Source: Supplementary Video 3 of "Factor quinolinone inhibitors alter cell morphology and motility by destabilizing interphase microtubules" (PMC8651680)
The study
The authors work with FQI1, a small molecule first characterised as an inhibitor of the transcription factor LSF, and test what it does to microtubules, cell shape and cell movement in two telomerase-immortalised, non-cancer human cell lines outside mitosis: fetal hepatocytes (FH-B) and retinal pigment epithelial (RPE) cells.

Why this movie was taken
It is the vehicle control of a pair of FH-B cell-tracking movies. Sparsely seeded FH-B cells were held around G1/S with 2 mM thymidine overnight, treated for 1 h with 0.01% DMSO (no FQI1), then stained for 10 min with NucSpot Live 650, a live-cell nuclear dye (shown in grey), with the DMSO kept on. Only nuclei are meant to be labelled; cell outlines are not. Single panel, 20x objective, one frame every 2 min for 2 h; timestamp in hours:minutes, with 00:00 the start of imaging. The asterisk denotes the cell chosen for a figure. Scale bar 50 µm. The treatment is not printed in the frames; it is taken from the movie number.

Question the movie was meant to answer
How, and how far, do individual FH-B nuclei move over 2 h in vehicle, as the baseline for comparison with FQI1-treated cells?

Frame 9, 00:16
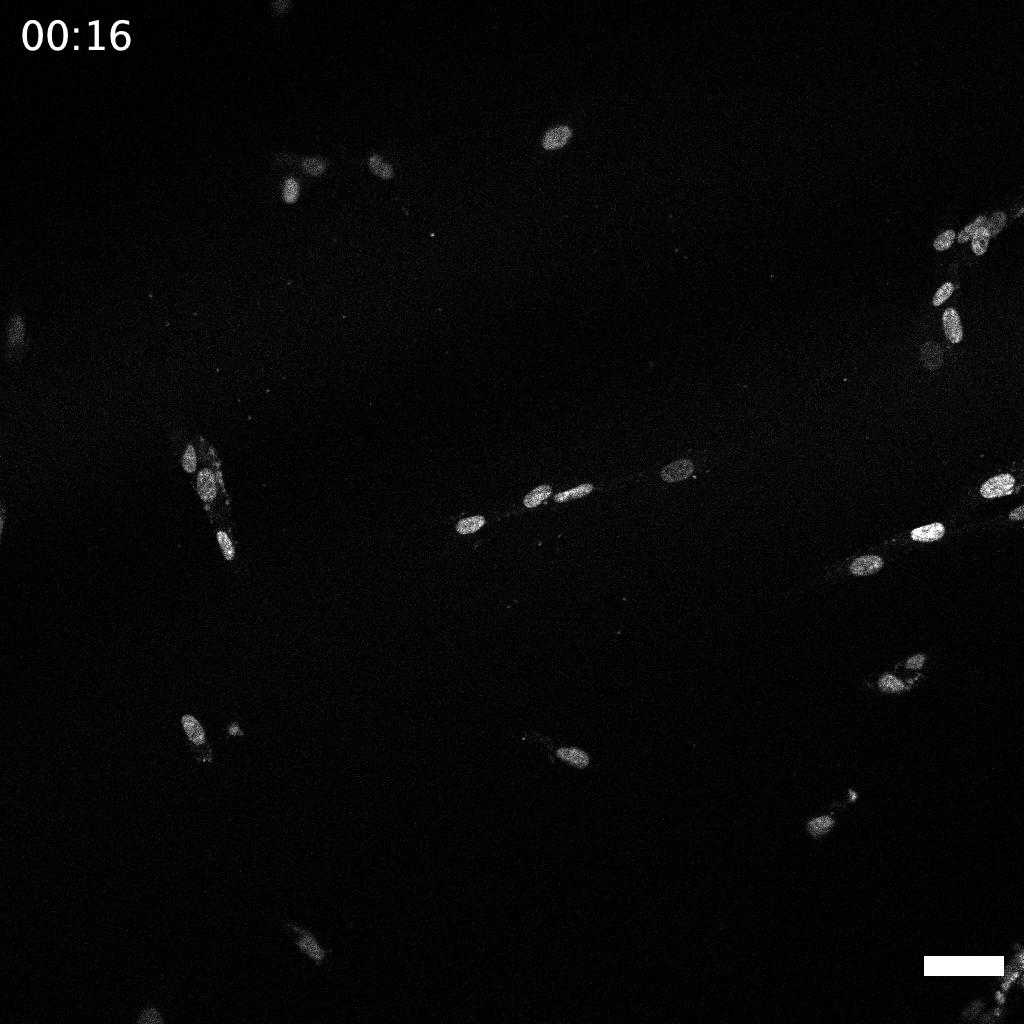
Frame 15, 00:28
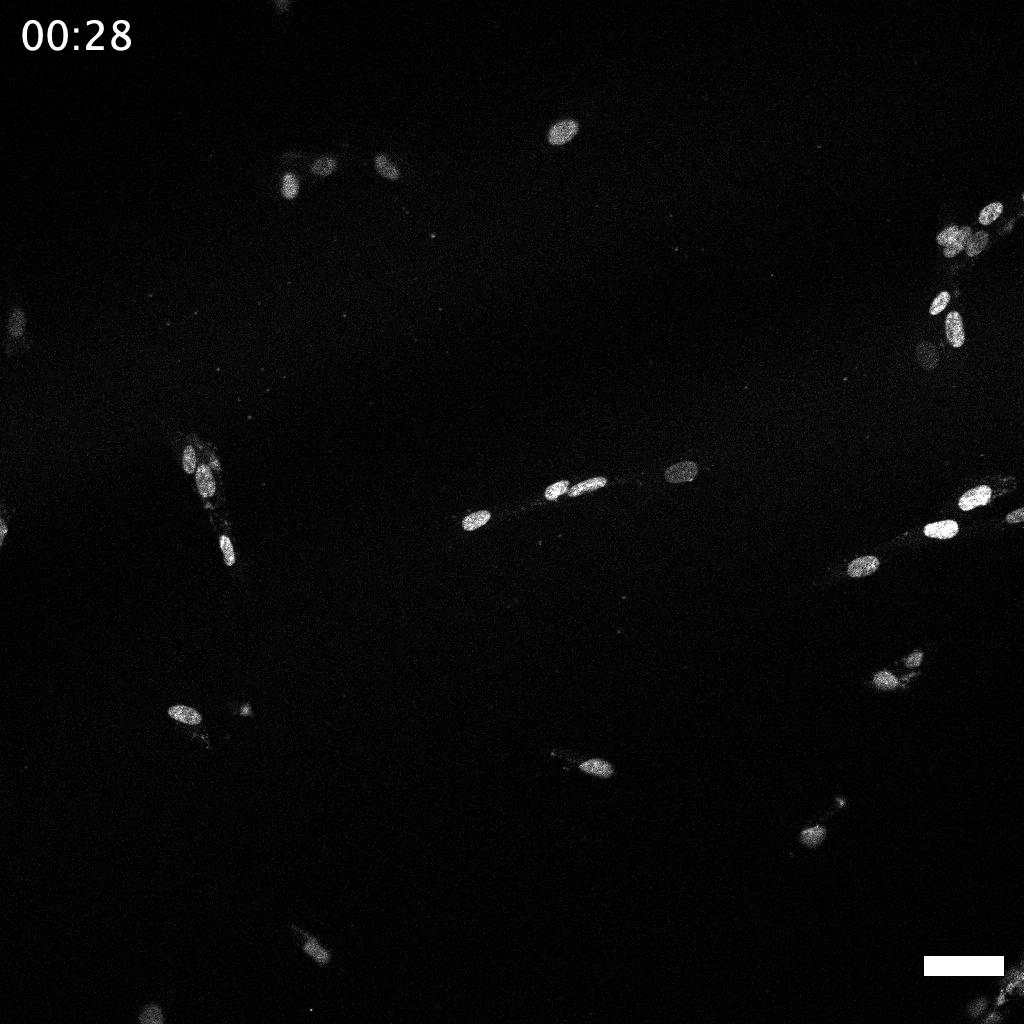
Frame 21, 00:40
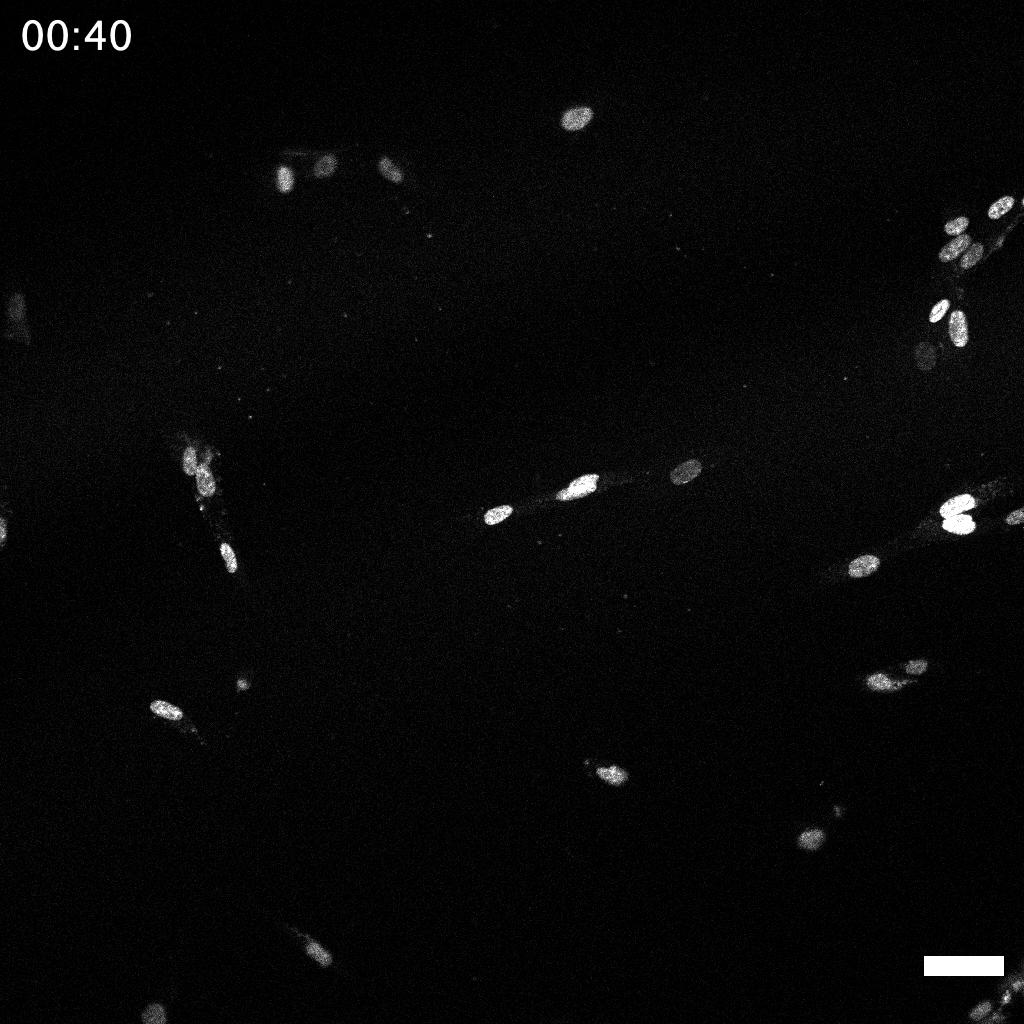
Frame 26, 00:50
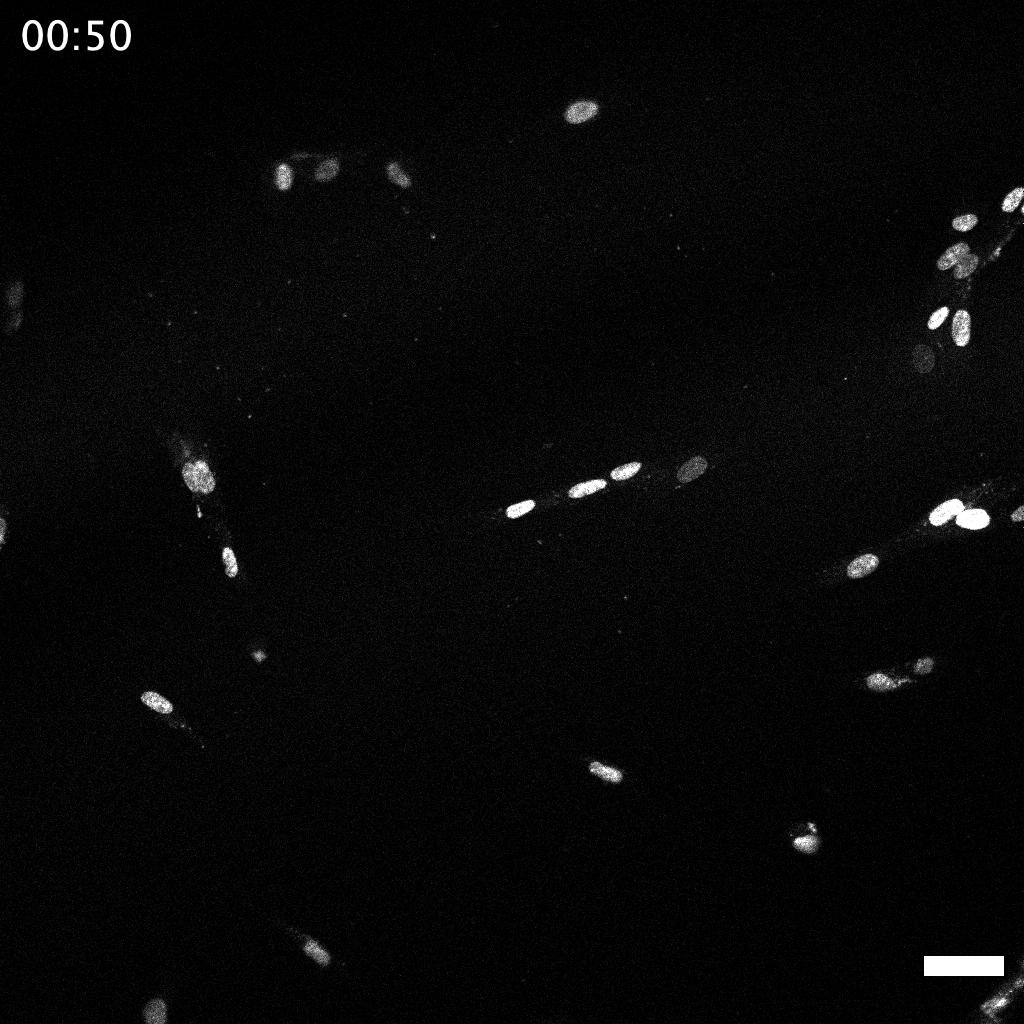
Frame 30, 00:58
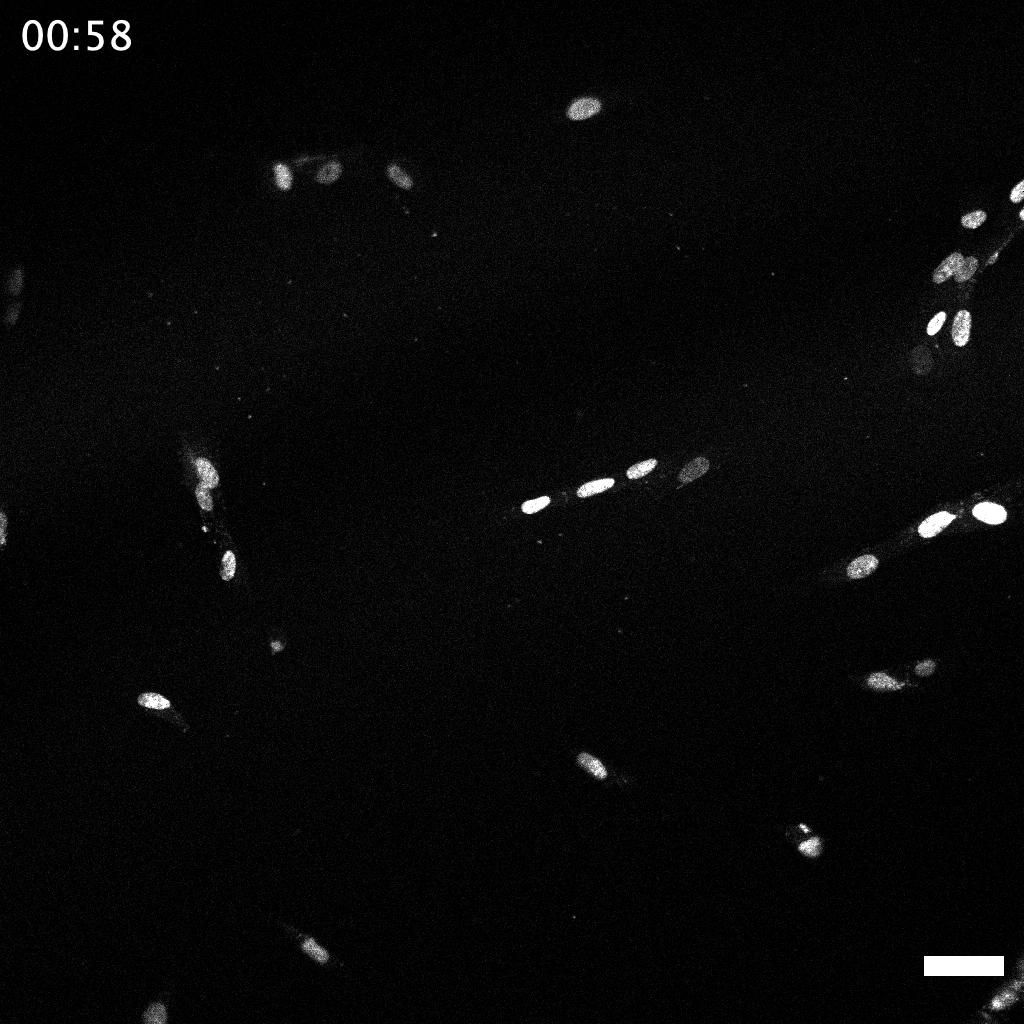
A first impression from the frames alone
A small stained body glides almost straight for over an hour, faster than the average of any tracked nucleus. Seen: the body is much smaller than any nucleus and comes into focus near the lone lower-left cell at about 00:10. It moves slowly until about 00:40, then runs nearly straight up and to the right, about 205 µm by 02:00 (about 2.6 µm/min). Substrate specks stay fixed, and nearby cells neither share its heading nor its persistence. A faint skirt changes side around it. Known: anucleate fragments of some cells, such as keratocytes, can crawl persistently. Inference: it could be a self-propelled cytoplast, a small motile cell such as a contaminant or leukocyte-like cell, or a particle carried by slow convection. Its slow-then-fast behaviour and sustained heading make it worth resolving, and automated nuclear tracking could count it as a very fast nucleus.

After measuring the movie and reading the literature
A tiny, probably crawling body outruns nuclei
In one film of human liver-derived cells, a single body about a quarter the area of a typical nucleus appears beside a cell and travels almost straight for over an hour, more than twice as fast as any of 27 nuclear tracks, with a faint fan on its forward side, so it is more likely a very small living cell or cell fragment than drifting debris.

This movie is a vehicle baseline for how far fetal hepatocyte nuclei travel. One object in it behaves differently. It is absent for five frames, faint at 00:10 and in focus at 00:12 beside the lone lower-left cell. Its core is about 6 µm across, roughly a quarter the area of a typical nucleus and just as bright in the DNA dye. It creeps at about 1.2 µm/min for half an hour, gathers speed, and from 01:00 runs at about 3 µm/min with straightness 0.93, about 240 µm net. None of 27 nuclear tracks averages above 1 µm/min; the best 40-minute window is 1.2, against 2.9 for the body. Drift is under 4 px and the track has no jump. The motion is real, in one body in one movie.

What drives it has not been tested: there is no membrane or actin label, transmitted light or inhibitor. What is seen is a dim fan. At first it lies behind; it then swings round, and in 39 of 39 frames from 22 to 60 the front is brighter than the back. Its direction in the image changes, so it is not a fixed halo. This favours crawling. Three things count against: the body was already moving while the fan lay behind, the fan fits past motion at least as well as future motion, and its staining stayed flat while a nearby nucleus brightened by a third, which would suit dead, already stained DNA. Specks show no common flow, but that test was weak. I put crawling of a small DNA-bearing cell or fragment at about 75%.

The bright core argues against an anucleate cytoplast or a blebbisome, which lacks nuclear staining and blebs continually. The neighbouring nucleus lost neither area nor signal, so the body did not bud from that nucleus. A small stray cell is simplest. The nearest description opened is of rare, small, fast cells with front lamellipodia in primary rat hepatocyte cultures, two to four times faster than this one.

The source paper does not mention the body in the passages, Fig 5, Fig S5 or movie legends examined. Fig 5d stops near 98 µm, so it was evidently not counted; automated tracking could have added it as an outlier. Nothing similar appeared in the three other nuclear-dye movies. It is a single, real event of unknown identity.

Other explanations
Debris or apoptotic body carried by flow or rolling (about 13%): for it, sudden arrival in focus, bright compact core, flat early staining, early movement with the skirt behind; a flexible tail on a body slowed by the surface could also point downstream. Against it, the skirt turns round and then stays in front, speed rises steadily, and transient specks show no common displacement (weak test).
Anucleate cytoplast or blebbisome-like vesicle (about 10%): size and autonomy fit. Against: core as bright as nuclei in a DNA dye; published blebbisomes lack nuclear staining and bleb continually. The dye does label cytoplasm faintly, so DNA is not proven.
Imaging artefact, drift or splice (about 1%): smooth track, drift under 4 px.
Micronucleus or organelle in an unseen thin cell process (about 1%): the track crosses about 200 µm of dark substrate; by contrast the dot near (860,790) has a visible stalk.

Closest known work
Nearest opened: PMC13511627 (passages): rare, small (10.9 µm; nucleus-to-cell ratio 0.31), fast cells in primary rat hepatocyte cultures, with front lamellipodia and long migration phases. Same: rarity, small size, forward fan, persistent runs, liver-derived culture. Differs: mean 6-12 µm/min against about 3 here; primary rat culture, not an immortalised human line; no telopodia visible here.
PMC11906356 (opened by passages): blebbisomes, 5-20 µm, released by normal and cancer cells, motile on their own. Differs: no nuclear staining, continual blebbing.
PMC5206284 and PMC2645504 (listing abstracts only): models of lamellipodial fragments that switch from still to moving, and of cells splitting into pieces.
Left as new: only a single example in an FH-B culture of a small, nuclear-dye-bright body moving this way. Ten searches found no report in FH-B cells.

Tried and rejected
First tracker run failed (start position off target and size limit too strict); rerun with corrected settings. Lag scan of skirt against motion did not show the skirt leading: past motion fits better over all frames, and equally well from frame 22; the claim that the skirt steers was dropped. Transient-speck flow test: no common displacement, low power, no positive control. Signal loss from the lone nucleus as proof of budding: none. Other small bodies in the movie rejected: the dot near (860,790) is tied to a cell, the dim pair at the left edge is beside another nucleus, the top-edge spot is cut by the frame.

